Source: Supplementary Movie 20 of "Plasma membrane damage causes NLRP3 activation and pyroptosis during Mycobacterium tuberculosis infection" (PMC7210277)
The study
The authors infect human monocytes and macrophages with Mycobacterium tuberculosis (Mtb) and use live single-cell imaging to study membrane damage, inflammasome activation and cell death.

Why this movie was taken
To follow three reporters together in the same infected cell. The cells are THP-1 (human monocytic line) macrophages infected with Mtb expressing BFP (blue, shown in every panel). Left panel, green: mNeonGreen-ALG-2, a calcium-binding protein used as a reporter of plasma membrane damage. Middle, magenta: Galectin-3-mScarlet, which binds glycosylated proteins normally confined to the inner phagosomal membrane and is used as a reporter of phagosome rupture. Right, grey: ASC-mIRFP670, an inflammasome adaptor protein; its gathering into a compact speck is the readout of inflammasome assembly. Confocal time lapse, 117 frames, printed clock 0.00 to 87.00 min (about 45 s per frame); whether 0 min is the start of infection is not stated. Scale bar 10 µm.

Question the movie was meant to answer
Does the distribution of each reporter change in an infected cell, and if so when, and where relative to the bacteria?

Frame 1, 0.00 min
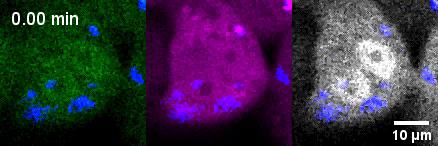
This macrophage carries several Mtb clumps and, at the start, its inflammasome is unassembled. Macrophages normally hold engulfed bacteria inside phagosomes, but Mtb, largely through its ESX-1 secretion system, can damage host membranes. Each reporter watches a different consequence. ALG-2 binds calcium and gathers where calcium enters through a wounded membrane, helping recruit ESCRT repair machinery. Galectin-3 binds luminal sugars once a phagosome breaks open. ASC polymerises into a single speck when a sensor such as NLRP3 fires, for instance after potassium loss, and the speck activates caspase-1, which can drive pyroptosis.

ALG-2 is now dim and diffuse, with no clear accumulation even beside the large bacterial clumps at the cell's lower edge, so there is no sign of ongoing calcium-linked wounding. Galectin-3 is mostly spread through cytosol and nucleus, but is concentrated on one small bacterial clump near the upper edge, so that phagosome has probably already been breached. ASC shows no speck; it fills two rounded regions, probably two nuclei or lobes of one. Their dark centres match gaps in Galectin-3, suggesting nucleoli, and nuclear ASC is common in resting macrophages. One damaged phagosome has therefore not, so far, been enough to trigger visible ASC assembly.

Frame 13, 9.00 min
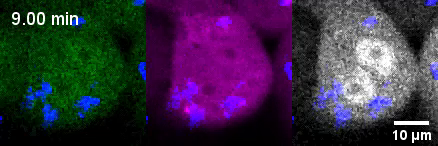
A second compartment holding Mtb now appears to have been breached, and the damage is local. Between about 4.5 and 6 min Galectin-3 gathers into a compact focus within the lower bacterial clump at the cell's edge, and it is still there at 7.5 and 9 min. By 9 min it sits against one side of the bacteria rather than coating them, so probably only a patch of phagosome membrane, or a torn fragment of it, has exposed its luminal sugars. The clump is rearranging meanwhile, which could reflect cytoskeletal transport or a change of focal plane.

Galectin-3 on the upper clump had faded by 1.5 min and stays weak, so my earlier inference of a breach there is less secure; the focus may simply have moved out of plane.

ALG-2 shows no accumulation at the new focus, so this breach occurs without detectable plasma membrane wounding. ASC remains nuclear and diffuse without a speck, so limited phagosome damage has not visibly triggered inflammasome assembly over these minutes.

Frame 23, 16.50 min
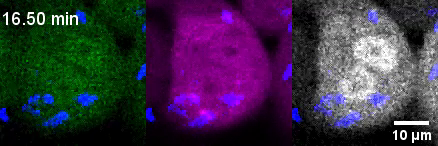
The breach in the lower Mtb compartment persists without visibly spreading to the whole clump. Galectin-3 weakens around 11.25 min but is clear again from 12.75 min, and at 16.50 min it sits on the nuclear-facing side of the lowest bacteria. It stays with this clump while the clump turns to lie along the cell edge, which supports binding to damaged membrane still attached to, or trapped beside, the bacteria. The turning is probably cytoskeletal transport, and the flicker is probably the small focus moving through the focal plane, so its brightness cannot be read as repair or new rupture.

The other clumps gain no comparably distinct focus. ALG-2 remains diffuse, even beside the breached compartment, so there is still no detectable plasma membrane wounding. ASC forms no speck; the lower nuclear region is dimmer at 16.50 min, but its nucleolar gap blurs too, so a focus shift is likelier than ASC leaving the nucleus. The cell has now carried this lesion for about ten minutes without visible inflammasome assembly.

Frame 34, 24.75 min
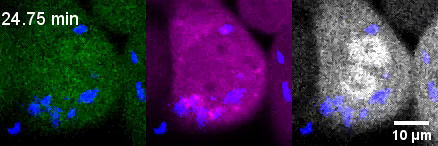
Phagosome damage now involves a second group of Mtb. From 18 min Galectin-3 begins to collect on the neighbouring clump at the cell's lower edge. It persists there unevenly, and by 24.75 min forms a bright patch on the clump's nuclear-facing side, while the first focus remains beside the lowest bacteria. Either a separate phagosome has ruptured or a shared compartment has torn further; the clumps are shifting and touching, so the frames cannot separate these. The gradual gain over several minutes suggests that luminal sugars are being exposed piecemeal.

Small Galectin-3 spots also appear away from visible bacteria, in the upper cytoplasm and later near the cell margin. They may be damaged endolysosomes or membrane fragments, though a sharper focal plane could be revealing existing ones.

ALG-2 stays diffuse, even beside the newly marked clump. ASC forms no speck, and the lower nuclear region is bright again with a clear nucleolar gap, supporting the earlier focus-shift reading. Spreading phagosome damage has still not visibly triggered inflammasome assembly.

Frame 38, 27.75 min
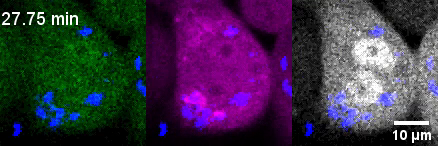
Galectin-3 is building up at two damaged sites, so each breach is exposing more luminal sugar or gathering torn membrane. On the nuclear-facing part of the left-hand clump, separate spots merge into one broad patch by about 26.25 min, and by 27.75 min the patch overlaps the uppermost bacteria. The second focus, first beside the small bacterial group near the cell's lower edge, overlaps that group by 27.75 min. Galectin-3 is multivalent, so it could crosslink exposed glycoproteins and help compact the membrane remnants, but movement of the bacteria and fragments could also bring the signals together.

Damage remains selective: the large clump beside the lower nuclear region has no comparable patch, and bacteria between the two foci are only weakly marked. Those compartments may be intact, or may have lost their damaged membrane.

ALG-2 stays diffuse at both sites, and ASC remains mainly nuclear without a speck. Stronger Galectin-3 recruitment has therefore not yet been accompanied by detectable plasma membrane wounding or inflammasome assembly.

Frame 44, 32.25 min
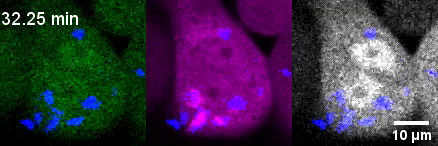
Phagosome damage now reaches the Mtb group between the two earlier lesions. Galectin-3 is weak there through 31.50 min, then forms a bright elongated patch across these bacteria by 32.25 min. Both older patches remain, so this is not simply one of them relocating. The jump within one 45-s interval contrasts with the piecemeal gain on the left-hand clump and suggests a larger tear exposing many luminal sugars at once. The clump was loosening and shifting just beforehand, so an already marked membrane could instead have swung into focus; persistence would help decide. Weak marking earlier therefore fits a compartment that was still largely intact.

A separate Mtb group, first lying outside the visible cell body, approaches and meets the clump's outer edge by 31.50 min. The macrophage may be drawing it in with a thin protrusion, but uptake is not shown, and it carries no Galectin-3.

ALG-2 stays diffuse, including at the contact, and ASC stays mainly nuclear without a speck: a third damaged site has brought no immediate detectable response from either.

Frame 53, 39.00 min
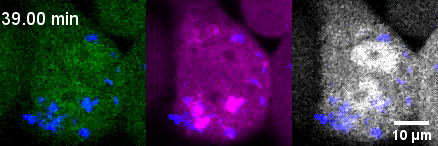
The large Mtb clump beside the lower nuclear region, spared until now, has lost its phagosome integrity. Galectin-3 shows no distinct patch there at 34.50 min, is bright by 36.00 min, covers much of the clump by 36.75 min and persists. Such fast, broad recruitment suggests a large tear, and favours an intact compartment beforehand over one already stripped of its membrane. The clump changes outline as it becomes marked, perhaps because confinement is lost, though rotation would look similar.

The patch on the middle group persists, supporting real damage over a passing focus shift. The lowest group loses most of its Galectin-3 after 34.50 min as it moves along the cell edge; it may have separated from its membrane remnants, or the focus left the plane. The outer group remains unmarked.

ALG-2 shows no local accumulation at the new breach. ASC forms no speck; slight dimming of the lower nuclear region is within its earlier fluctuation. Even this larger rupture has triggered no visible inflammasome assembly within about three minutes.

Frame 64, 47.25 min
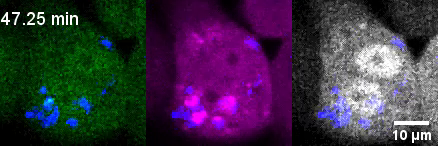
Calcium-linked membrane wounding may now be starting at one Mtb site. ALG-2, diffuse until now, briefly forms a tiny spot on the left-hand clump's nuclear-facing group at 43.50 min, is not distinct there at 44.25 or 45.75 min, then gathers more brightly over the same group at 47.25 min. Galectin-3 has marked this group since about 18 to 25 min, so the phagosome was breached well before ALG-2 arrived. Bacteria freed from their phagosome are probably pressing on and injuring the plasma membrane, admitting calcium that recruits ALG-2. In other cells ALG-2 also joins damaged endolysosomes, so the location alone cannot settle which membrane is leaking; persistence will test whether the wound is sustained.

Galectin-3 stays on the other breached groups. It softens on the clump beside the lower nuclear region, perhaps as membrane remnants disperse, and returns on the lowest group by 44.25 min, making permanent separation from its remnants less likely. ASC forms no speck.

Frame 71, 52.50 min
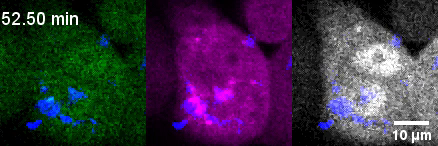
Calcium-linked wounding at the left-hand Mtb clump now looks sustained. ALG-2 dims at 48.00 min but is visible again from 48.75 min through 52.50 min, always as a small focus on the same nuclear-facing bacteria. A lesion lasting minutes suggests repeated injury or incomplete ESCRT repair, probably where bacteria press on host membrane; whether that is plasma membrane or the damaged compartment remains unresolved. The focus does not spread across the clump.

Galectin-3 shows no comparable expansion. Its two patches on the left-hand clump come together as the bacteria pack closer, which suggests gathering of existing damaged membrane rather than a new breach. The lowest bacteria string out along the cell edge, while Galectin-3 stays at one end, fitting bacteria moving out of their membrane remnants. The outer group separates from the clump, still unmarked, so it is probably not in a ruptured phagosome.

ASC shows a small bright spot in the upper cytoplasm, far from the ALG-2 site: it was glimpsed at 45.75 and 47.25 min, recurs from 49.50 min and is distinct at 52.50 min. It could be an early speck, but it is only modestly brighter than the cytosol, and neither cytosolic nor nuclear ASC is depleted, so I would not call assembly.

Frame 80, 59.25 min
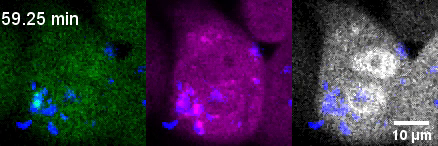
Calcium-linked wounding is intensifying at the one Mtb group already marked by ALG-2. The focus weakens around 54 min, recovers at 54.75 min and brightens strongly from 55.50 min, and by 58.50 to 59.25 min is larger and slightly extended along the bacteria. This group meanwhile separates from its neighbour and shifts outward, next to the cell margin by 57 min. That position makes plasma membrane injury by pressing bacteria more likely, though damaged endolysosomal membrane is not excluded. Growing ALG-2 suggests continuing calcium entry that repair has not yet closed.

Galectin-3 does the opposite here: its broad patch shrinks to a small focus by 57 min and is weak by 59.25 min, so bacteria are probably shedding or leaving phagosome remnants. The neighbouring and lowest groups keep bright Galectin-3 without ALG-2, showing that phagosome rupture alone does not recruit it. Galectin-3 also fades on the clump beside the lower nucleus, where a focus shift may contribute.

The upper ASC spot persists through 59.25 min at much the same brightness, without growing or draining the ASC around it. A working speck would be expected to capture most of the cell's ASC, so this is probably a small ASC cluster or a marked organelle, not inflammasome assembly.

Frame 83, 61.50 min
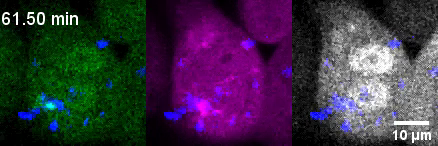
Calcium-linked wounding surges at the same Mtb group, then contracts. ALG-2 brightens by 60.00 min and spills past the bacteria into adjacent cytoplasm or membrane; at 60.75 min a second, weaker patch lies on the marginal side. By 61.50 min only a compact focus remains, with a faint trace at the margin. ALG-2 extending past the bacteria suggests that a wider stretch of host membrane was recruiting it. The contraction could mean partial repair, since ESCRT can remove wounded membrane, or the lesion leaving focus.

The marked bacteria meanwhile move inward to meet the neighbouring breached group, bringing ALG-2 to the edge of its Galectin-3 patch, which broadens by 61.50 min. That patch may be gathering remnants or exposing more luminal sugar. At 60.75 min, ALG-2 and Galectin-3 were still on separate groups, so their new closeness probably reflects movement rather than ALG-2 responding to that rupture. The outer bacteria reconnect with the clump, still without Galectin-3.

ASC stays mainly nuclear, and the small upper spot persists without growing, so even this stronger wounding has not yet visibly triggered inflammasome assembly.

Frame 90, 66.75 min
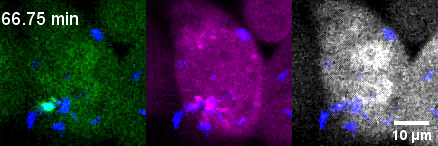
Calcium-linked wounding is not resolving: it builds again at the same Mtb group, so the contraction at 61.50 min was at most a transient repair. ALG-2 stays compact at 62.25 min, shifts toward the marginal side by 63.00 min, then broadens and brightens from 64.50 min to a large, strong patch with a small satellite at 66.75 min. Waxing and waning at one site suggests ESCRT repair competing with repeated injury where bacteria press near the cell margin, though which membrane is leaking remains unresolved.

Galectin-3 returns to this group from about 63 min, so my suggestion that these bacteria were shedding their phagosome remnants is weakened. By 66.75 min it forms several foci, with the main ALG-2 patch lying just marginal to the nearest one, so the two reporters probably mark largely different membranes.

ASC forms no speck. The nuclear regions lose contrast by 66.75 min, but the nucleolar gap in Galectin-3 fades too, favouring a focus shift over ASC redistribution.

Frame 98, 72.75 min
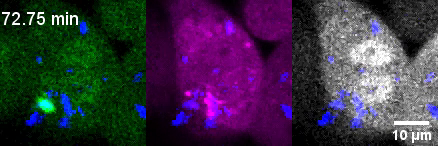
Calcium-linked wounding at the left-hand Mtb group is now sustained rather than pulsing. ALG-2 stays large and strong over these bacteria from 66.75 through 72.75 min, with no contraction like that at 61.50 min, so injury is probably keeping pace with or outrunning ESCRT repair. It remains confined to one group near the margin, so the wounded membrane is local. The calcium need not be: in another infected cell from this study, loaded with a calcium dye, calcium rose throughout the cell while ALG-2 gathered brightly only at the bacteria.

The two kinds of damage now separate more clearly. Galectin-3 here is mainly a small focus on the nuclear-facing side of the ALG-2 patch. The neighbouring group keeps a bright Galectin-3 patch, which lengthens as the lowest bacteria rejoin it by 72.00 min, but gains no ALG-2. The outer bacteria carry neither reporter.

ASC nuclear contrast and nucleolar gaps return by 67.50 min, confirming a focus shift. A faint ASC spot beside the small Galectin-3 focus around 69.75 min does not persist, so several minutes of continuous wounding have produced no speck.

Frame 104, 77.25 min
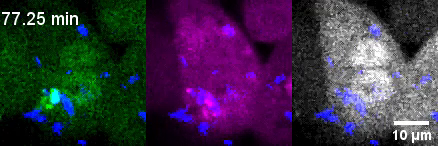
The wounded membrane and the Mtb are starting to come apart, and ALG-2 is now changing beyond the wound itself. ALG-2 stays strong as one patch over the bacteria through 75.00 min, while that group moves inward and meets the neighbouring breached group by 75.75 min. From then ALG-2 divides: a bright part still covers the bacteria, and weaker patches trail on the marginal side, where by 76.50 to 77.25 min few bacteria remain. ALG-2 that outlasts bacterial contact suggests it is held on damaged host membrane, perhaps remnants or ESCRT-repaired patches; a wound spreading toward the margin would look similar.

The lower nucleus, nearest the wound, gains about a fifth in ALG-2 between 75.00 and 76.50 min, while the upper nucleus does not and Galectin-3 in the same nucleus does not rise. In another infected cell from this study, nuclear ALG-2 rose as propidium iodide leaked in, so calcium is probably spreading inward here, though calcium itself is unlabelled.

The neighbouring group touches the ALG-2-coated bacteria yet gains no clear ALG-2, so a ruptured phagosome plus proximity is still not enough. Its Galectin-3 patch persists but breaks into softer foci by 77.25 min. ASC stays mainly nuclear without a speck.

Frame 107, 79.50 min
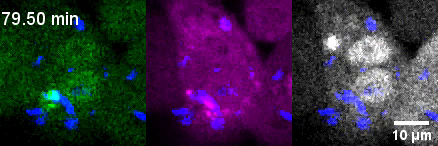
The macrophage has now assembled its inflammasome. ASC is still diffuse in the cytosol at 78.75 min, but by 79.50 min a single, very bright compact speck has formed. The all-or-none appearance within one 45-s interval fits polymerisation: once a sensor nucleates ASC, filaments recruit the soluble pool. Capture has only begun, though. ASC is down by about a fifth to a third in the cytosol on the speck's side of the cell but barely at the far side, and the neighbouring cell's ASC is unchanged. Nuclear ASC largely remains, probably because it must first leave the nucleus.

The speck lies in the upper cytoplasm, roughly 15 µm from the ALG-2-marked bacteria and on neither damage reporter. A cell-wide signal fits, probably potassium loss through wounded membrane activating NLRP3, although these reporters identify neither. ALG-2 stays strong on the same Mtb group, its marginal patches shrinking, and the lower nucleus remains enriched in ALG-2; Galectin-3 persists on the neighbouring group. Assembly thus follows over 30 minutes of recurrent ALG-2 recruitment and much longer phagosome damage; that order favours sustained wounding as trigger but does not prove it.

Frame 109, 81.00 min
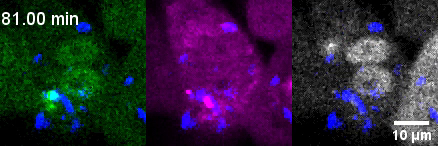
The macrophage's inflammasome is still drawing in soluble ASC, and the nuclear pool is now beginning to drain. The speck stays intense at 80.25 min while the cytosol around it darkens further, and both nuclear regions dim progressively through 81.00 min. The neighbouring cell's ASC stays bright, which argues against bleaching. ASC probably exits the nuclei and is captured as cytosolic ASC runs low, supporting the delayed nuclear export suggested at 79.50 min.

At 81.00 min the speck looks abruptly small and dim. An ASC polymer is very stable, and no ASC returns to the cytosol, so the speck has most likely moved out of the focal plane rather than come apart.

ALG-2 remains strong on the same Mtb group, with its marginal patch, so assembly has neither followed nor brought closure of that wound. Galectin-3 still marks the neighbouring group. Diffuse Galectin-3 and ALG-2 are retained in the cell, so there is no sign yet of the lytic leakage expected in pyroptosis.

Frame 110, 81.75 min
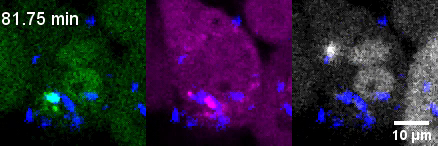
The ASC speck is intact and the nuclei are still losing ASC to it. It is bright and compact again at 81.75 min in nearly the same place, which supports the view that its dimness at 81.00 min was a focus shift rather than disassembly. Both nuclear regions dim further, the upper one most. Focus moved again, but the lower nucleolar gap is sharp and the neighbouring cell stays much brighter, so continuing export and capture of ASC probably explains most of the loss.

The speck touches a small Mtb group in the upper cytoplasm that carries neither ALG-2 nor distinct Galectin-3. Contact with these bacteria is therefore unlikely to be a local damage trigger; in other macrophages, NLRP3 specks form at the microtubule-organising centre [PMC5493753], which is unlabelled here.

ALG-2 stays strong on its group with a small marginal satellite, and Galectin-3 on the neighbouring one, so the wound remains open or unresolved. Diffuse cytosolic ALG-2 is about a fifth lower than at 79.50 min and Galectin-3 about a tenth lower. That may be the start of leakage, but the focus shift could account for a drop this small, so I would not yet call lysis.

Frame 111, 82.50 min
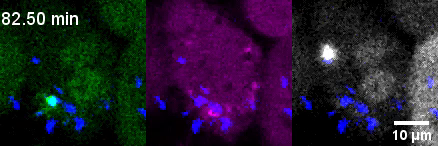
The macrophage now appears to be losing soluble contents, the first clear sign of lysis, three minutes after speck assembly. Since 79.50 min diffuse Galectin-3 has fallen by about a fifth and cytosolic ALG-2 by nearly a third, and the lower nucleus loses its extra ALG-2, while the neighbouring cells hold steady. Several Mtb groups change outline or vanish together, so a focus shift contributes, but it would not readily explain a loss shared by two reporters in only this cell. In a nigericin-treated cell from this study, both diffuse reporters likewise began to fall within about 1.5 min of the speck.

The speck is broader and brighter than at 81.75 min, which firmly rules out disassembly at 81.00 min. The upper nucleus falls almost to the level of the depleted cytosol and the lower one dims further. Capture of ASC probably continues, but leakage now adds to the nuclear dimming.

ALG-2 contracts to a compact focus on the same bacteria, with a weak haze around it, and the neighbouring group's Galectin-3 patch shrinks to its outer edge; with focus changing, neither shows repair. Small dark gaps, possibly vacuoles, lie along the opposite margin beside Galectin-3 spots, probably damaged endolysosomes or membrane remnants.

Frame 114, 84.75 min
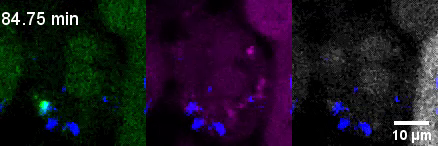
The macrophage is emptying quickly: leakage first clear at 82.50 min has become large. Diffuse Galectin-3 and cytosolic ALG-2 fall together, and by 84.75 min both are down to roughly two fifths of their level at 79.50 min, while the adjacent cell's stay bright. ALG-2 leaves the cytosol faster than the nuclei, so the nuclei stand out, probably because protein drains more slowly through nuclear pores. Focus is shifting too, but that alone would not explain a loss shared by two reporters and largely confined to the cell with the speck. Caspase-1 cleavage of gasdermin D, followed by wider membrane rupture, is the likely cause, though neither is labelled.

Membrane-bound reporter stays behind: ALG-2 remains strong on the same Mtb group without spreading around the cell, and Galectin-3 spots along the opposite margin stand out as the diffuse pool fades. Galectin-3 on the neighbouring group disappears with those bacteria, probably out of focus.

The speck abruptly becomes a faint haze at 83.25 min, again most likely leaving the focal plane as the dying cell changes shape, since no ASC returns to the cytosol; a speck in a nigericin-treated cell from this study blurred out in the same way about three minutes after forming. The nuclei keep dimming, now partly through leakage.

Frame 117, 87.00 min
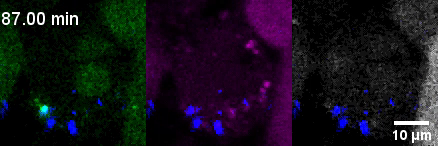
The macrophage keeps losing soluble protein, which strengthens the case for lysis. Diffuse Galectin-3 falls steadily to a faint residue by 87.00 min while the adjacent cell's stays bright. ALG-2 drains unevenly: the upper nucleus fades, but the lower one still stands out, perhaps because its envelope retains protein longer or it lies better in focus.

Nuclear ASC is almost indistinguishable from the cytosol by 86.25 min. Because other soluble proteins are escaping too, this last dimming cannot be credited to speck capture alone. The speck has not returned, and even its haze fades; it is probably out of plane, but its fate is now unknown.

Membrane-bound reporter remains: ALG-2 stays on the same Mtb group with a small marginal tail, and Galectin-3 spots persist along the opposite margin. In this cell the order was Galectin-3 recruitment, recurrent local ALG-2, an ASC speck away from both, then apparent lysis, consistent with membrane wounding triggering the inflammasome but not proving it.

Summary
Mtb can damage host membranes, and each reporter senses a different consequence. Galectin-3 binds sugars exposed in broken phagosomes, ALG-2 gathers where calcium enters through wounds, and ASC polymerises when an inflammasome sensor fires. Galectin-3 marked one Mtb clump at 0 min, then a lower group from about 4.5 to 6 min. Further groups followed at 18 to 25, 32.25 and 36 min, so phagosomes were probably breached piecemeal. ALG-2 flickered at one already marked group from 43.50 min, was recurrent from 48.75 min, surged and contracted around 60 to 61.50 min, and stayed strong from 66.75 min, suggesting injury outpacing repair. At 75.75 min ALG-2 also rose in the nearest nucleus, probably as calcium spread inward. ASC stayed diffuse, mainly nuclear, until one bright speck formed between 78.75 and 79.50 min; a faint earlier ASC spot never grew. Cytosolic ASC was mostly captured by 81 min, with nuclear ASC lagging. From about 82 min diffuse ALG-2 and Galectin-3 fell together while neighbouring cells stayed bright, indicating probable lysis, perhaps through gasdermin D.

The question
Yes, all three reporters redistribute, and the movie answers when and where clearly for this one cell. Galectin-3 accumulates on or beside several Mtb groups (4.5 to 6, 18 to 36 min), and is already on one at 0 min. ALG-2 gathers later, at a single group (43.50 min onward; 61.50 and 79.50 min frames). ASC forms its speck last, at 79.50 min, roughly 15 µm from the ALG-2 site and on no Galectin-3 patch. The causal reading is only partly answered: order favours sustained wounding over phagosome rupture as trigger, but what activated the sensor is not shown. Nor does this movie show which membrane ALG-2 marks; in other infected cells of the study, calcium rises and propidium iodide enters as ALG-2 gathers at bacteria, which supports plasma membrane.

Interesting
First, several Mtb groups carry Galectin-3, yet only one gains lasting ALG-2, even when another touches it (75.75 min). Wounding may need direct contact between bacteria and plasma membrane. Confidence is moderate, from one cell. Test with a plasma membrane label, calcium imaging and ESX-1-deficient Mtb.

Second, ASC drains in a staggered order: the cytosol on the speck's side starts within 45 s, and most cytosol is depleted about 1.5 min after the speck is first seen, while the nuclei need over two minutes to halve. Nuclear export may limit speck growth. I am fairly sure of the order up to about 81 min; later, leakage confounds it. Test with photoconvertible ASC, export inhibition and gasdermin D-deficient cells.

Third, Galectin-3 spots line the opposite margin at the end (82.50 to 87.00 min). Similar spots were there before the speck, some next to small Mtb between 30 and 41 min, so many probably mark older phagosome damage that stands out as the diffuse pool leaks away; new endolysosomal damage during death is possible. Confidence is low. Test with LAMP1 labelling, full z-stacks, and comparison with nigericin-treated uninfected cells.

